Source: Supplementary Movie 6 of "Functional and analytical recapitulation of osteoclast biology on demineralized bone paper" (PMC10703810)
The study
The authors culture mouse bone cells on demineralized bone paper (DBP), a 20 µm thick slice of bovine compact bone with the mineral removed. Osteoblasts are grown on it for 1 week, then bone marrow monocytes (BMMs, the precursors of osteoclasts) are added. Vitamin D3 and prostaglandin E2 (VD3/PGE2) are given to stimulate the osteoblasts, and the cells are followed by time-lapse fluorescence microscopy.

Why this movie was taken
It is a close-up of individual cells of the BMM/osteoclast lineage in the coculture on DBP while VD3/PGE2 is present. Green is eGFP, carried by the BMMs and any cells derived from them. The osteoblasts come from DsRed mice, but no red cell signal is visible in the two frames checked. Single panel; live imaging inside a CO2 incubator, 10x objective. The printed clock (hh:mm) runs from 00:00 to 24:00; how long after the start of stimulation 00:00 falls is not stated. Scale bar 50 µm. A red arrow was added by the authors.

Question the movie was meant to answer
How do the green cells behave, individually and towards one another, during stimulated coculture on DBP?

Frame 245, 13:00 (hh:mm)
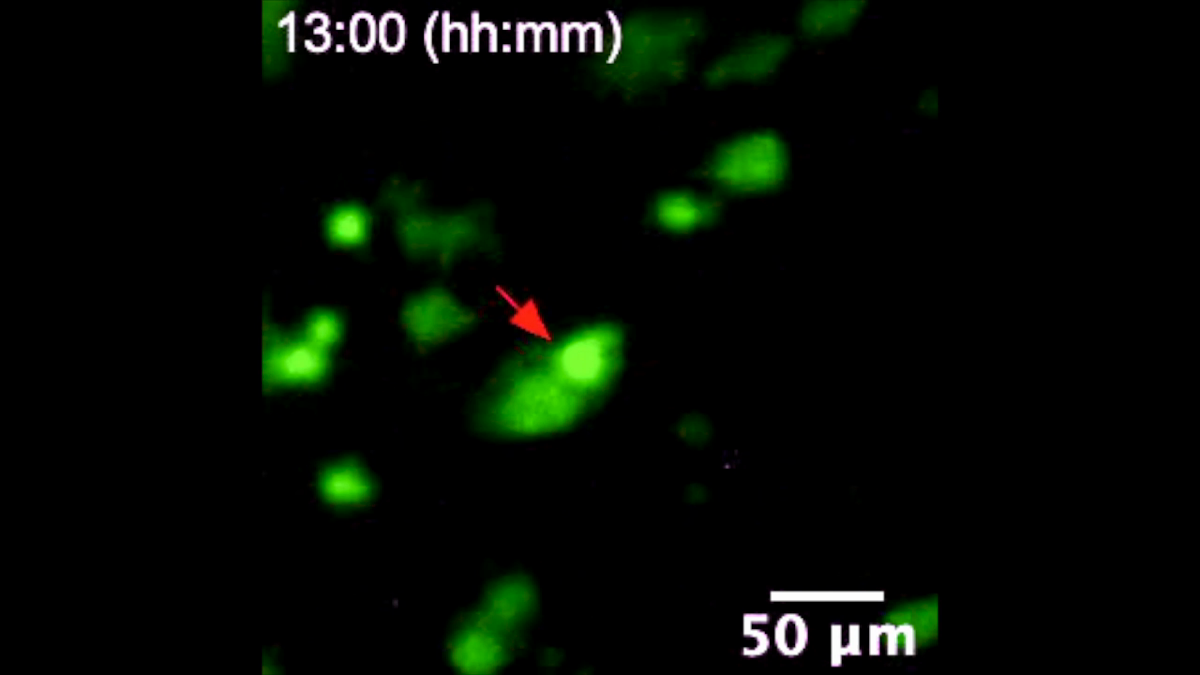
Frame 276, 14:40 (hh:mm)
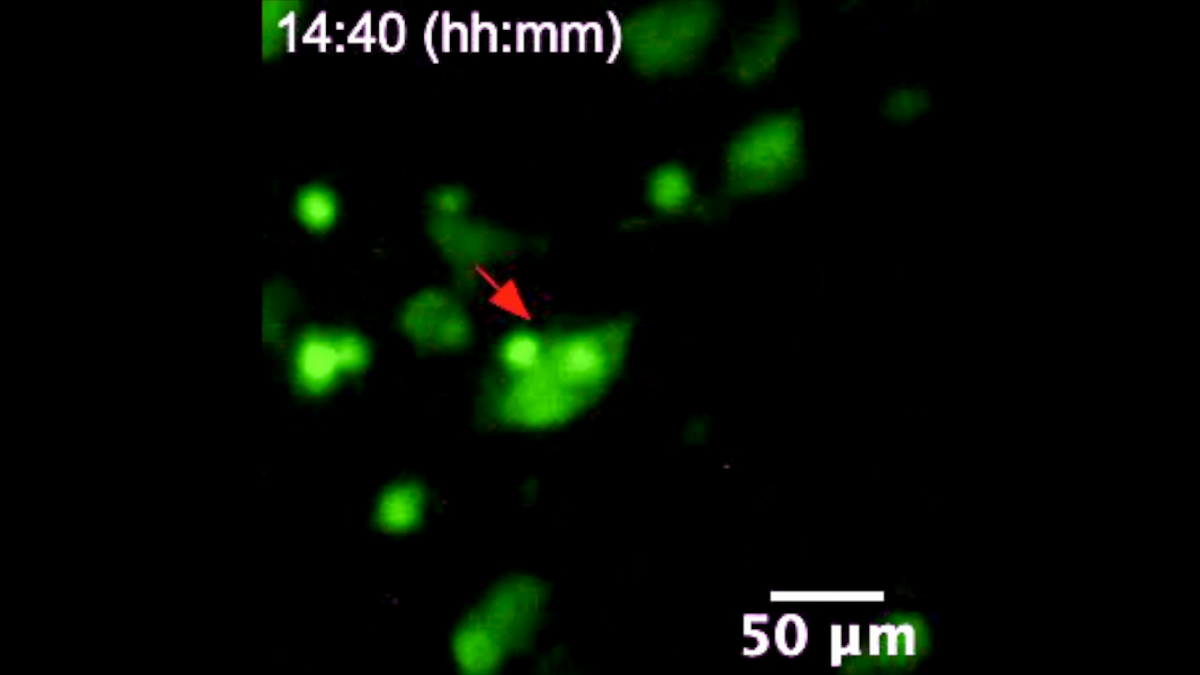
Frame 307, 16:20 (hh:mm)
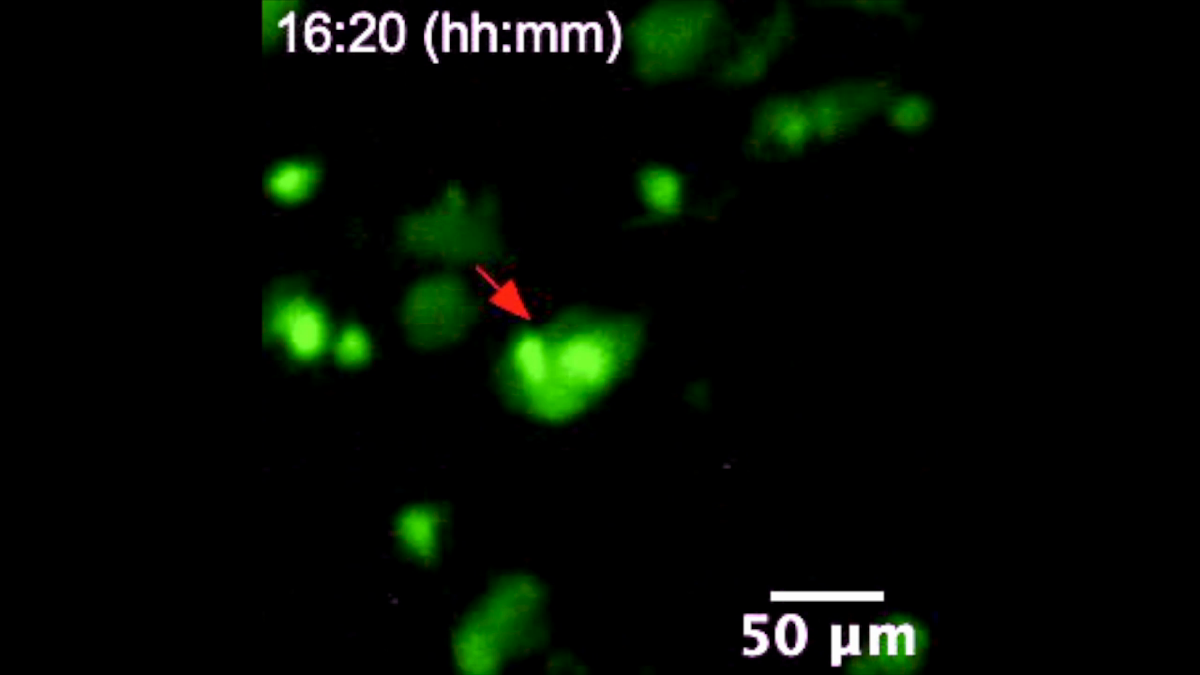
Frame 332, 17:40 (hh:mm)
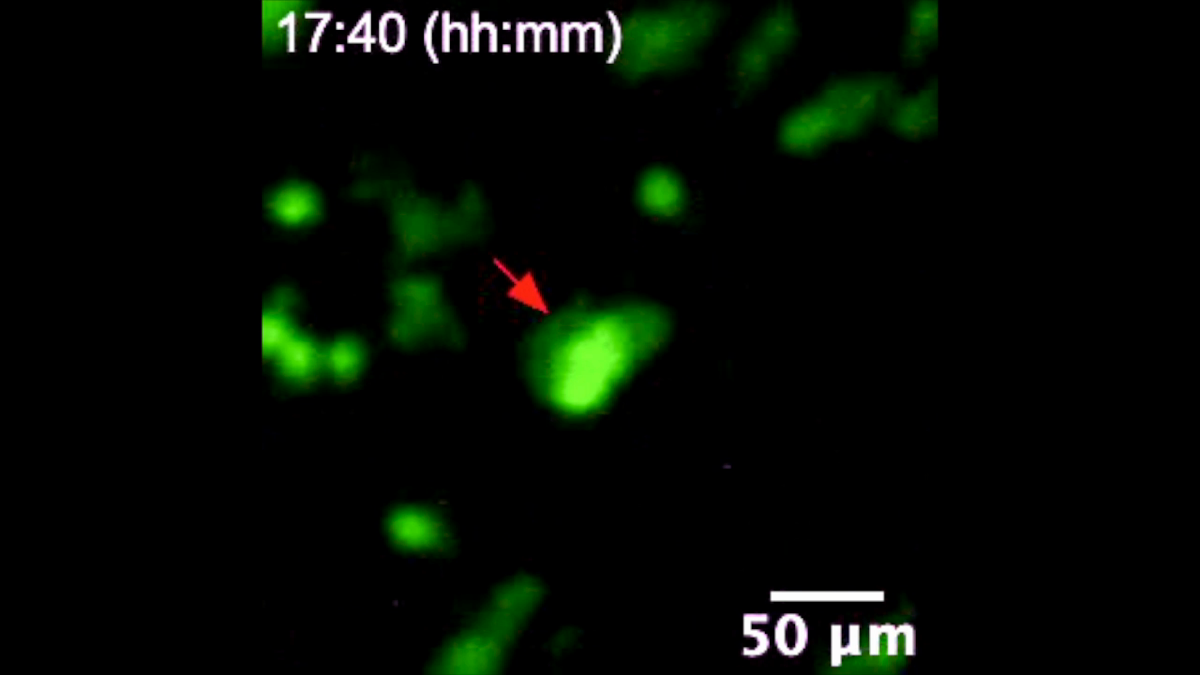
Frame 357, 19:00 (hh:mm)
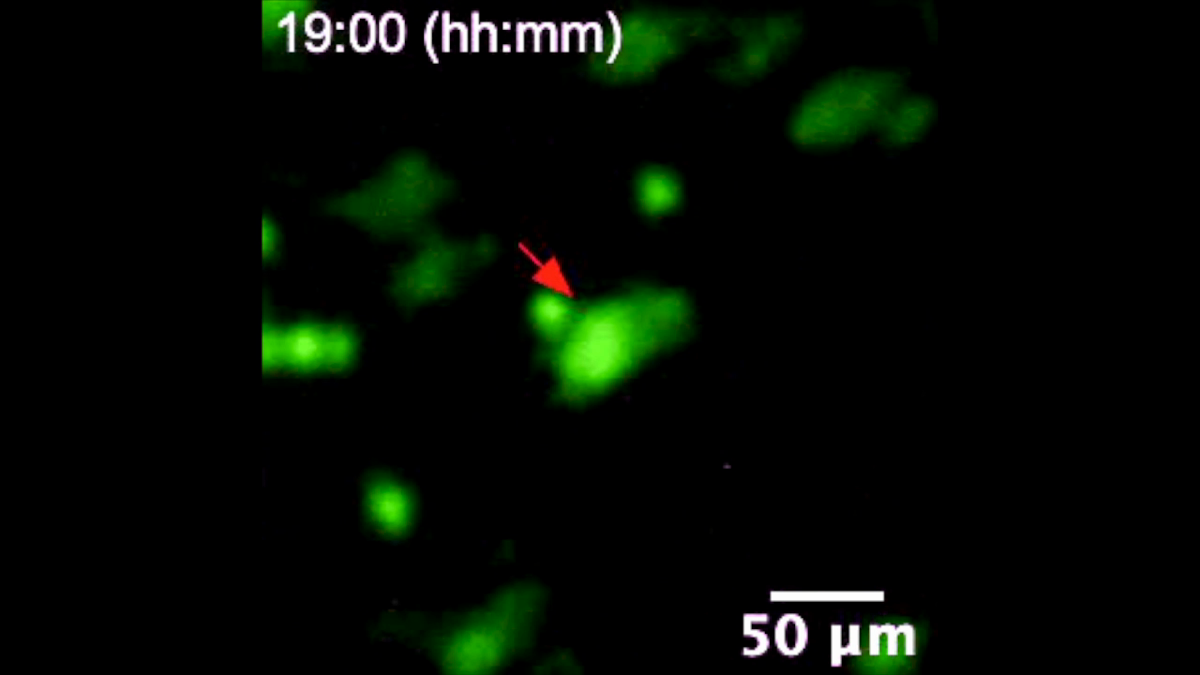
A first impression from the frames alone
The small rider cell has no seen arrival: it may be a bud or a released internalised cell. Seen: a compact bright body becomes distinct over the merged cell at 12:40-13:00, moves within its outline for hours, bulges from its edge at 18:40 and is free by 21:00, with no cell seen walking in. The notes' intensity accounting finds that the merged cell without the rider at 21:20 holds as much eGFP as the merged cell at 12:20, so about one small cell's worth has been added without a visible source. Possible sources are a cell settling from above, a cell already stacked there, slow eGFP synthesis followed by budding, or a cell taken inside and later released. Established: osteoclasts can split into smaller motile daughters (osteomorphs) in other work, and cell-in-cell states occur in other cell types. Inference: budding or temporary internalisation would change the reading from failed fusion to fission or emperipolesis.

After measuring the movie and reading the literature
The rider cell probably walked in beforehand
In this one sequence, the small bright cell that seems to appear on a fused bone-cell precursor is most likely a neighbour that walked up hours earlier and rounded up, although a brief, reversed joining of the two cells cannot be ruled out.

No marker in this movie separates a stacked cell from a fused or swallowed one, and one test I relied on failed: unequal brightness across a joint also occurs in the pair the authors count as fused. What follows concerns one rider in one movie.

The first reader saw a compact cell become distinct over a merged osteoclast precursor, move for hours and step off, and suggested a bud or a released internalised cell because no arrival was seen. The body and its exit are real. The exit conserves signal (14.73 units before, 12.54 + 2.11 after), and two units is one ordinary small cell.

An arrival can, however, be proposed from the images. The cell marked by the left white arrow touches at about 09:20. Its end brightens and compacts in place from 11:20 to 12:20. Between 12:20 and 12:40 that lobe empties (luma 198 to 32) and a compact body lies 24 um away. Total signal does not step (12.68, 12.88, 12.48, 12.63). A new cell landing would give 15.7-16.6 in a clip-aware simulation; 13.63 was seen. So a sourceless appearance is not needed. The identity across that one gap is inferred; a step this large is within the rider's later range but uncommon (3 of 16 steps).

After leaving, the rider touches the merged cell again, lies over it, appears at its far edge and returns. By eye, compact cells also overlap larger cells at 00:00-01:20 and 10:00-11:20. In Movie 7 nucleated compact cells gather at one osteoclast from outside; three other movies opened are too coarse.

Against a simple walk-in: the left cell measured 1.3-1.6 units when spread and 2.1 as rider; the merged body gained about two units (roughly 20%) by 21:20 without a known source, partly hidden by clipping; and a brief cytoplasmic join followed by separation would look the same. I put never-fused at about 0.58 and reversed fusion at 0.20. Budding and internalisation have no positive evidence but are not excluded.

The paper presents Movie 6 only as fusion; Figs 6 and 7, the supplementary text, peer review and movie descriptions do not mention the rider. Jansen 2012 (PMC3349023) already shows brief contacts and motile mononuclear cells crossing osteoclasts, and PMC6221100 describes partners crawling on top before fusion. What is left is a single long contact by a cell marked as joining, whose fusion status is untested.

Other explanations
(1) Reversed or incomplete fusion: the left cell joined cytoplasm for a time, then re-separated. For: the authors mark it as joining; the boundary is poor at 11:40-12:20; its end brightens towards the body's level; the brightness control does not exclude it. Against: the lobe remains a peak and leaves as one ordinary cell's worth. About 0.20.
(2) Temporary internalisation and release. For: inside the outline for about 6 h in projection. Against: repeatedly at the edge at 14:40-17:20, and afterwards climbs on and off. Not excludable in one plane. About 0.07.
(3) New cell from above. For: another compact cell appears from out of plane at 10:00 and is gone at 12:00 (2.38 units, then a 0.28 remnant). Against: clip-aware landing test (15.7-16.6 predicted, 13.63 observed), lobe already bright before. A cell stacked earlier or settling slowly is less well excluded. About 0.07.
(4) Bud from the merged cell after slow eGFP gain. Against: the compact body exists before most of the gain. About 0.05.
(5) Movement of the cell's own thick or nuclear region. Explains the near-fixed second spot near (580,357), not the detaching body. About 0.03.

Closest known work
Nearest: PMC3349023 (opened, passages), Jansen 2012: live imaging; short contacts before fusion; small very motile mononuclear cells moving across osteoclast bridges; separated compartments can return and fuse again. Same: motile small cells crossing an osteoclast. Differs: plastic or bone slices, bridge breaking. Left as new: only one example of a long (about 11 h) stay and departure on DBP, of a cell marked as joining.
PMC6221100 (opened, passages): 'from top' contact is 5.2% of fusions; those fused.
PMC7938889 (opened, passages): osteomorph fission in vivo; no daughter is shown here.
PMC4048669 (opened, passages): fixed-cell partner heterogeneity, not a direct match.
PMC7554939 (opened by keyword, no match).
Searches for osteoclast cell-in-cell gave no direct match among returned titles; this is not proof of absence.

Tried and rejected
Dim-versus-bright ends as proof of non-fusion: rejected after the control, since the first fused pair and the right-arrow cell show the same inequality. Hops as typical behaviour: weakened, only 3 of 16 later steps are 50 px or more. Saturation: tested by paste-and-clip; it cannot hide a whole new cell at 12:40 but can hide about 1.3 units later. Global brightening: rejected by frame total, though one clump also rose. Vanishing right-hand cell as source: merged object 14.81 then 14.79 at 11:40-12:00, the lobe already bright. Compact upper-left neighbour as source: a separate dim one-cell object (2.0-2.15) lies beside its last place at 12:20-13:00, so it is probably accounted for, but that identity is inferred and a swap with the left cell is not strictly excluded. Rider apertures over the body were discarded as contaminated. Repeated file frames were collapsed and drawn arrows masked.

